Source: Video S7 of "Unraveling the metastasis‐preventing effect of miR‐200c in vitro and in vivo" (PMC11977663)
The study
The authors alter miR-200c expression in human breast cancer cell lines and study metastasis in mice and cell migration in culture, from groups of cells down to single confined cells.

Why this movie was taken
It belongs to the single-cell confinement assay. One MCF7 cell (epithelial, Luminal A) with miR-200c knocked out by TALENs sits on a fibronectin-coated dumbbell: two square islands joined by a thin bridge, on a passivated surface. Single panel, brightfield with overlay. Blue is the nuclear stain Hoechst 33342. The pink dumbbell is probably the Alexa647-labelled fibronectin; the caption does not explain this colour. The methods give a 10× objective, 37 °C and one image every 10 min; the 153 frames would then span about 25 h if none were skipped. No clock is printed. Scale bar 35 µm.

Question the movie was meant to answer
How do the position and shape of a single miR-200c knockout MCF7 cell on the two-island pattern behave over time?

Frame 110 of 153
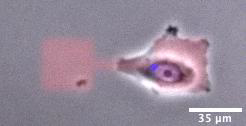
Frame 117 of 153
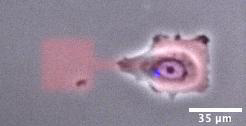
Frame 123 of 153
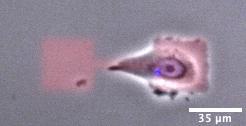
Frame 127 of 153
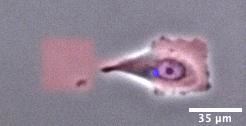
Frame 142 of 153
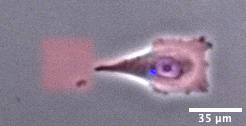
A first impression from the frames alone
Nucleus moves sideways onto the bridge axis, and the cell becomes mirror-symmetric, as the long-stalled foot starts to advance again. Seen: the nucleus leaves the bridge axis in the first hours. By eye it sits roughly 6-9 µm to one side from about frame 17 to frame 105. Between about frames 110 and 123 it moves back toward the axis, and by frames 148-153 it lies almost on it. Over the same period the lopsided spindle of thick cytoplasm becomes a rounded, centred body and the two foot flanks become matching arcs. The foot, stalled for about 50 frames, restarts between frames 118 and 123. The notes record these events separately but do not link them. Inference: lateral centring may let cytoplasm, microtubules or tension feed the bridge evenly, so sideways nuclear position could gate extension more than bridgeward position does. The reverse is also possible: a newly taut, symmetric foot could centre the nucleus. One event in one cell shows order at best, not cause.

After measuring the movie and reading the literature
Nucleus recentres before one stalled foot restarts
In one breast cancer cell whose foot had stalled on a narrow bridge, the nucleus began sliding back to the midline about two hours before the foot moved again, but the foot had earlier moved just as fast with the nucleus off-centre, so a gate is not supported and the timing may be chance.

The tests that would show cause (more knockout cells, tension imaging, perturbation) cannot be run from these movies, and those that could be run came out against the proposed gate.

A miR-200c knockout MCF7 cell sits on one island and pushes a foot along the bridge. The first reader saw its nucleus return to the bridge axis as the stalled foot set off again, and suggested that sideways nuclear position gates extension.

The events are real, in one cell. The nucleus moved 8-9 µm aside by frames 16-22, stayed near 7.6 µm until about frame 106, then slid to 1.8 µm at frame 120. The foot, stalled near 19 µm, restarted at frames 117-121 and reached the bridge end by about 141. The nucleus led by 11-12 frames, about two hours at the stated interval. A fixed speck excludes drift.

The description needs correcting: after frame 120 the nucleus moved out again to about 4 µm while the foot advanced, and reached the axis only after about 145. Near mirror symmetry was also late.

The gate fails on this cell's own history. Recentring preceded only one of three foot steps. At frames 48-56 the foot advanced 8.5 µm, slightly faster than at the restart, with the nucleus 7-8 µm off axis. Centring does not predict later foot speed (best r 0.10), and a randomly placed onset would precede a step within 15 frames 30% of the time. One wild-type MCF7 nucleus drifted from 6 µm to the centre with no foot in any measured frame. One MDA-MB-231 cell got its foot across with the nucleus 6.3-7.3 µm off axis in three of eight episodes. These are single cells of other genotypes or types.

What is seen is that nucleus and outline recentred together late in the movie (Spearman 0.93, frames 100-153), so I favour one slow shape change of the cell body. But the two were unrelated before frame 105 (-0.09), and their coupled changes do not pass a surrogate test (p 0.075). Whether this change helped the foot is untested; coincidence is nearly as likely. A taut foot could have finished the centring but did not start it.

The paper plots only position along the bridge and sets MCF7 aside as non-hopping (Fig. 7, Fig. S4E,F). The nearest opened work shows feet crossing 3D channels while the nucleus stays behind (PMC11338266). What is left as new is one order of events in one cell. A restricted idea, that only far extension needs rough centring, survives in this cell (tip at most 20.3 µm while offset exceeded 6 µm) but rests on one event.

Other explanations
1. Chance overlap in time of independent nuclear wander and foot steps, about 38%. For: 1 of 3 steps follows recentring; a random onset does as well 30% of the time; no lagged correlation; the wild-type nucleus centres without a foot. Against: tight late nucleus-outline covariation, and the change in foot shape at restart. This can be true alongside the best explanation, which says nothing firm about the foot.

2. Sideways nuclear position gates the foot (the reader's idea), about 5%. For: order in the last event; the tip never passed 20.3 µm while offset exceeded 6 µm. Against: 1 of 3 steps only; the equal advance at 48-56 with 7-8 µm offset; 3 of 8 MDA-MB-231 foot-across episodes with 6.3-7.3 µm offset. A strict gate is excluded in this cell.

3. A newly taut foot pulls the nucleus to the axis, about 6%. Against: for the first step the nucleus moved first. Still open for the second step (139-149), when the tip was at the bridge end and nucleus and tip both moved inward (3.5 to 0.6 and 3.2 to 2.1 µm means).

4. Drift, tracking or display artefact, about 1%. Fixed speck stable, tracks agree, visible by eye.

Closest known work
Nearest: PMC11338266 (opened in passages). MDA-MB-231 cells in 3D dumbbells; cells trapped by narrow channels still form protrusions reaching the other side while the nucleus stays behind. Same: extension without nuclear entry. Differs: mesenchymal cells, 3D channel, no lateral offset in the passages read. Left as new: only the order of one lateral recentring and one foot restart in one MCF7 knockout cell.

PMC8963884 (opened in passages): protrusions precede polarised trafficking by about 20 min in RPE1 cells; imposed Cdc42 activity reorients the Nucleus-Golgi axis. Differs: protrusion leads there.

PMC3972233 (opened in passages): dynein- or actomyosin-driven nuclear movement in glioma cells on patterns that force a bipolar shape. Differs: cell type and geometry.

PMC12392504 (opened in passages): phase-field model of two-state hopping with no explicit nucleus.

PMC9982589 and PMC7348834: abstracts only; actin coupling of tips to nucleus on 1D fibres, and a review of centrosome centring.

I did not find lateral nuclear offset linked to foot restart in the passages and abstracts seen; search was limited to open titles and abstracts.

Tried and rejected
Foot-first order: rejected. Drift: rejected. Tip jump at frame 105: debris. Template 'rim126': unreliable. Pooled offset-speed Spearman as evidence: rejected, smooth series from one cell. Outline shape as a proven driver of the nucleus: not established (p 0.075; no relation at frames 16-105). Outline symmetry as a predictor of the tip: no positive lead above 0.14. MDA-MB-231 movie as support for centring: median offset 2.3 µm with foot across (18 frames) against 2.0 µm without (75 frames). Earlier count '5 of 18 frames at 4 µm or more': replaced by episodes, because frame 39 is a trailing tail, as are 40-41, and frames 99-100 are one event. Blue as nuclear marker: the brightest blue is a spot beside the nucleus, so the nucleolus was tracked. Wild-type foot test: first version crashed, rerun with a positive control in the main movie; one wild-type frame (116) is blank.

